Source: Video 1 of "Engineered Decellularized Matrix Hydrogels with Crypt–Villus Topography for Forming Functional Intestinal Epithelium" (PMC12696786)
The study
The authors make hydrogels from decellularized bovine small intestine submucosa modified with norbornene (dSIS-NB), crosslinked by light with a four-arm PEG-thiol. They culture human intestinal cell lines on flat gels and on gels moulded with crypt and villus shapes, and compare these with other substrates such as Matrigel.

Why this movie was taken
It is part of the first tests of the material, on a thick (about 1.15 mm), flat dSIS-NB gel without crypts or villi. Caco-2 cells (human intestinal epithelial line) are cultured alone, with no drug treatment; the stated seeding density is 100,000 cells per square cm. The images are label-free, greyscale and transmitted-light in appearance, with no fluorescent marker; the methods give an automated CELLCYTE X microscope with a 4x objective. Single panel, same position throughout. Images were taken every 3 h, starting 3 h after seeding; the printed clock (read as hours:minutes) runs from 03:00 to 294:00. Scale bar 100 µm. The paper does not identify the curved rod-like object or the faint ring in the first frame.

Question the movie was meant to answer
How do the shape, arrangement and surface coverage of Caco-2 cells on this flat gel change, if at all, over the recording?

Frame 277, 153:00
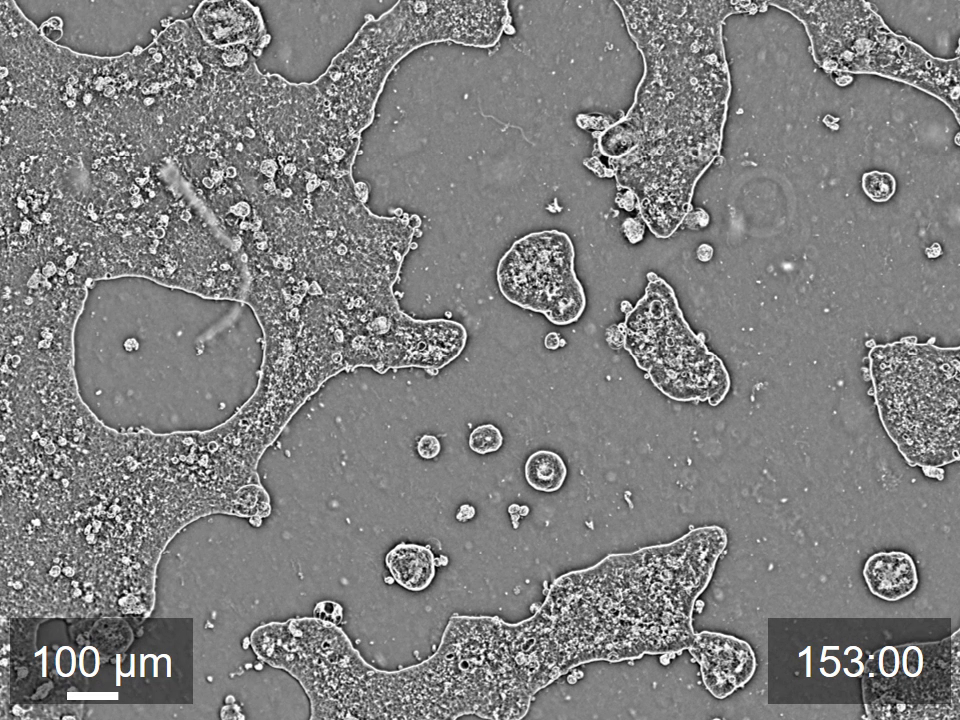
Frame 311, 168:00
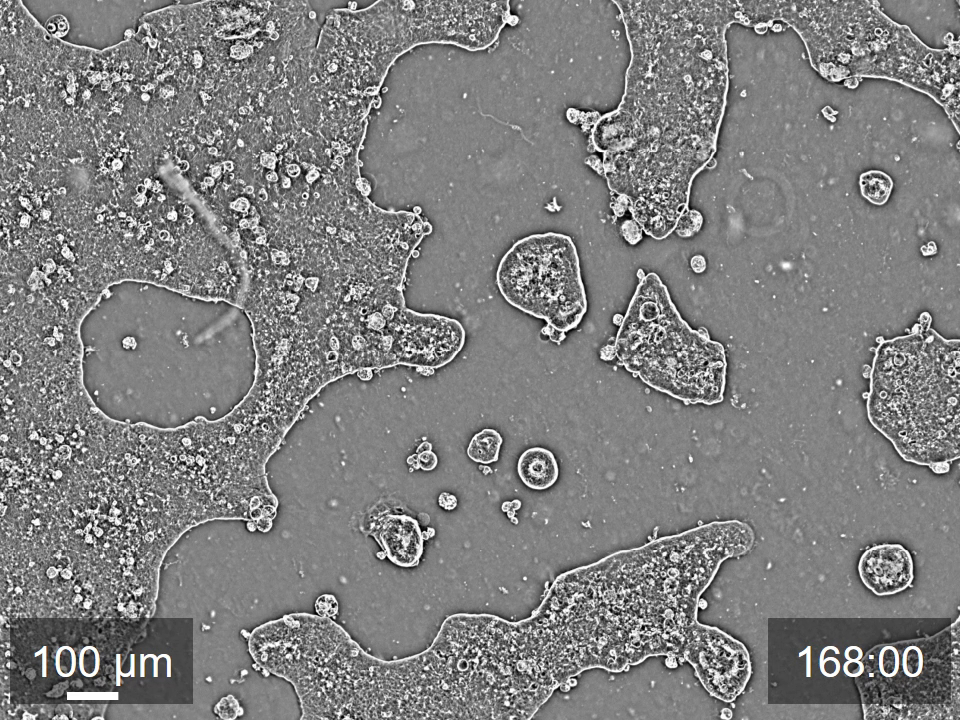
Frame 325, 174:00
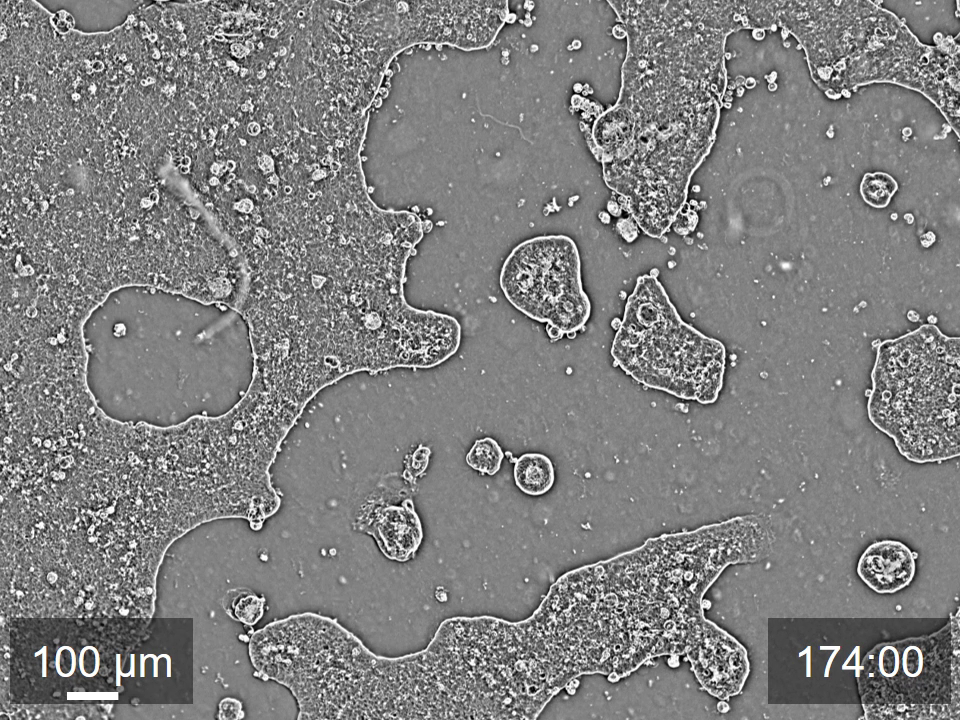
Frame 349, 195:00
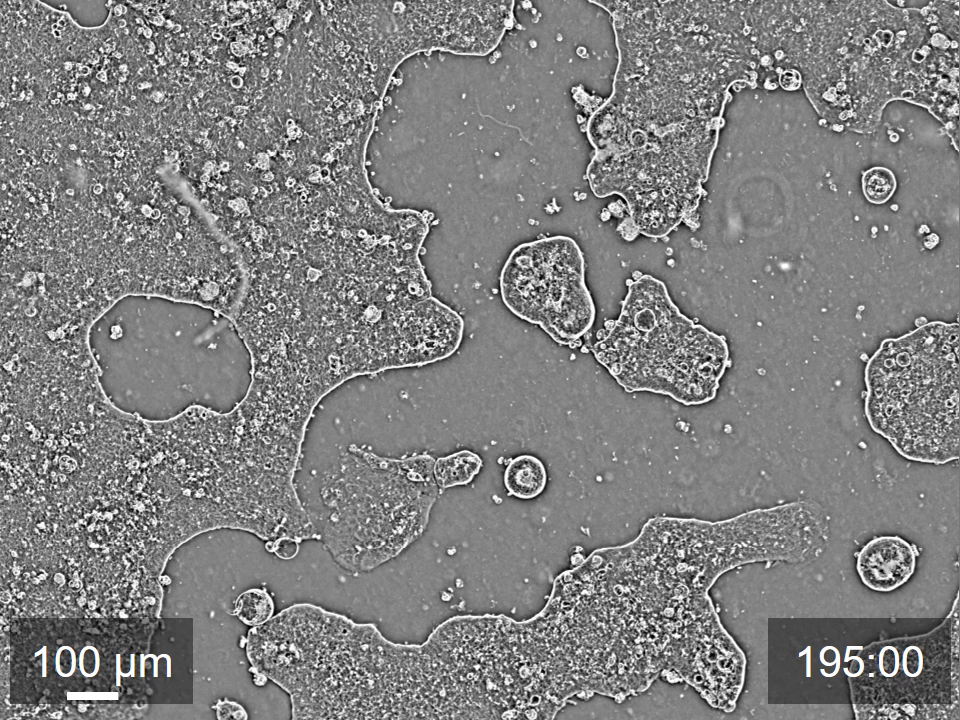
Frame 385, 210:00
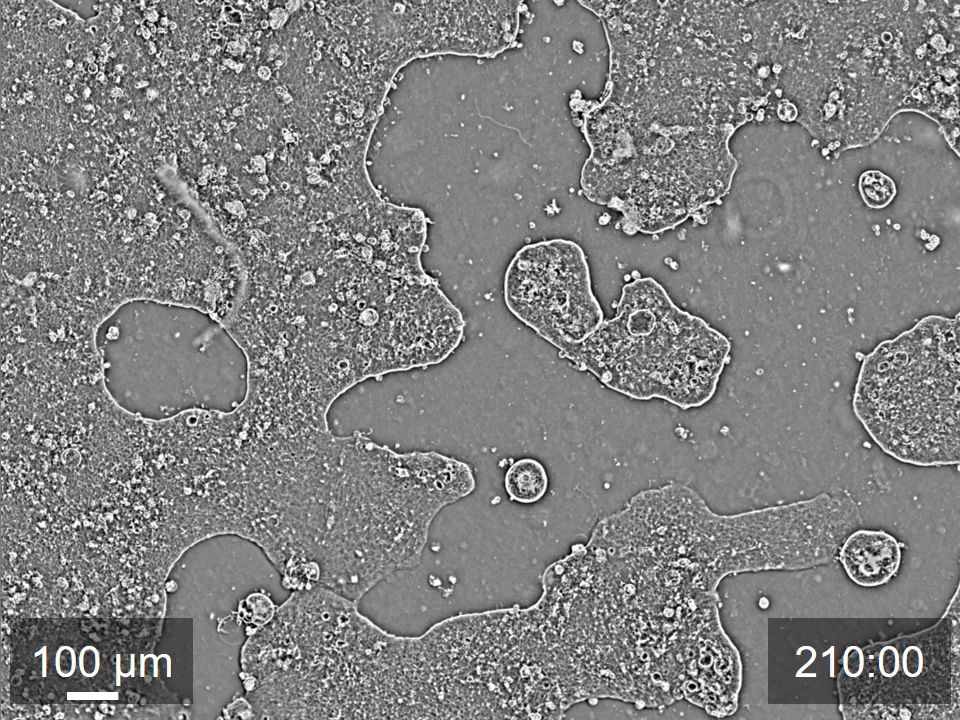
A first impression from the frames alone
A cluster that stays compact for days switches locally to spreading and becomes the bridge between the two largest bodies. The cluster keeps a compact outline until about 162 h, grows a ragged fringe on one side, then flattens into a thin patch by 195 h and links the main sheet to the lowest island by 210 h. The neighbouring sphere, in the same medium and on nearby gel, stays round. The fringe starts before the loose-body redistribution at 171-174 h, so that event did not start it. A wetting-like transition is one reading. A more creative guess is polarity reversal: an apical-out cluster would present few integrins to the gel until basal surface is exposed. Local matrix deposition or gel degradation could also do it.

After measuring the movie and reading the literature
One dormant cell clump flattens before being touched
On a flat intestine-derived gel, one of six compact clumps of human gut cells began to spread before anything visibly touched it, after about four days of staying compact, and then helped join two larger cell sheets, while the other five stayed compact until a spreading sheet reached them.

The tests that would settle a cause (stains for polarity, integrin and matrix, confocal height, viability, inhibitors) cannot be run on this label-free movie. What follows is about what happened, not why.

One clump of Caco-2 cells assembled from small bodies in the first two days and stayed compact from 57 to 156 h. Its area grew by 28 um2/h between 105 and 159 h. At 159-165 h its upper-left rim gave way to a thin ragged fringe while the opposite rim stayed sharp. Area then rose about 14-fold faster, and faster again after 171 h, as internal contrast fell by a third. When the fringe appeared, 150-180 um of empty gel separated it from the main sheet and 84-90 um from the lowest island; specks were stationary and no imaging gap intervened. The first reader's refuting case, a front reaching the cluster first, is therefore not seen. The later, faster phase overlaps fusion with a small neighbour. The bridge is real but shared: the patch joins the main sheet by 195-198 h and meets the island at 207-210 h beside the sheet's own corner.

The census narrows the claim. Of six compact bodies followed from 150 h, one of six spread before visible contact. Four stayed compact until a spreading body reached them, and one stayed round even while surrounded. So joining on contact is usual and self-started spreading is the exception. A body of the same area stayed compact to 201 h, which weakens a simple size rule.

The event is not wholly special to the clump, because a tip of the lowest island changed in the same way at 165-171 h. Coverage had also been quickening since about 138 h, so a field-wide change may set timing. On Matrigel the same contrast measure found no flattened body in the values printed, though thin rims appear late.

I read this as active wetting beginning at one rim segment. Polarity reversal and matrix conditioning are untested; the cluster's earlier movement argues weakly against a wholly non-adhesive clump.

The paper plots coverage and notes clusters and voids; Figure 1d shows a half-spread body, and Figures 3 and 4 give coverage and stained layers, not cluster fates. Figure S3 could not be displayed. Late spheroid spreading is known from PMC12442610. What remains is one well-isolated new example.

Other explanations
1. Polarity reversal of an apical-out cluster: untested, about 10%. For: late, one-sided onset. Against: the cluster shifted about 84 um between 105 and 159 h over a fixed background, suggesting it was attached and motile, and an established sheet edge switches likewise. Weak point: the lone sphere also shifted somewhat, so passive movement is not excluded.
2. Local matrix deposition or gel softening/remodelling: plausible contributor, 30-40%. For: latency of days; softer gels degraded after 10 days. Against: no visible change in the gel beforehand; equally old gel under five other bodies did not trigger them.
3. Medium renewal or another field-wide cue: about 25% as timing contributor. For: medium refreshed every 2-3 days, fringe and island tip coincide at 165 h, coverage quickens. Against as sole cause: 5 of 6 bodies did not respond. The loose-body shift at 171-174 h followed onset.
4. Lysis, with the patch made by other cells: under 5%; patch continuous with the cluster, empty gel around it. No viability dye.
5. Drift, focus or splice: under 3%; specks stationary and no gap in 147-183 h.
6. Projected-size threshold: weakened by one size-matched body that stayed compact; height unknown.

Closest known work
PMC12442610 (opened), nearest: breast carcinoma spheroids undergo active wetting; on laminin-rich substrate they stay round, and RAB5A-expressing ones show late spreading outside the core, possibly from cell-derived matrix. Same: cohesive round bodies that spread late. Differs: engineered cells, hours rather than days. What is left as new: one spontaneous, one-sided example in Caco-2 on dSIS-NB after days, with a same-size body nearby not switching.
PMC11696905 (opened): MCF7 spheroids on collagen spread 3-4 fold in 24 h, explained by interfacial tension. Same: shape sequence and similar speed (about 2.2 fold in 24 h here, net of the neighbour). Differs: no latency.
PMC11908352 and PMC6391775 (abstracts only): control of epithelial wetting; polarity reversal in enteroids.
PMC12696786 (opened): source.

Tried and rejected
A loose mask joined cluster and island; replaced by a tighter one. Ring phase correlation gave false drift of up to 30 px; replaced by specks. Track 'sp' in checks followed debris; the sphere was redone in a check, and its mask fuses with a neighbour after 165 h, so a check is used by eye. A census entry at row 647 proved to be clock text. The automatic event search found only this cluster and its absorbed neighbour but missed flattening visible by eye, so it does not show uniqueness. Early clumps opening at 15-57 h were seen but not tracked or counted, so they are not used as repeats. The larger pair flattened only after its two members had met, so it is not an independent repeat either. Literature searches gave no closer Caco-2 case.

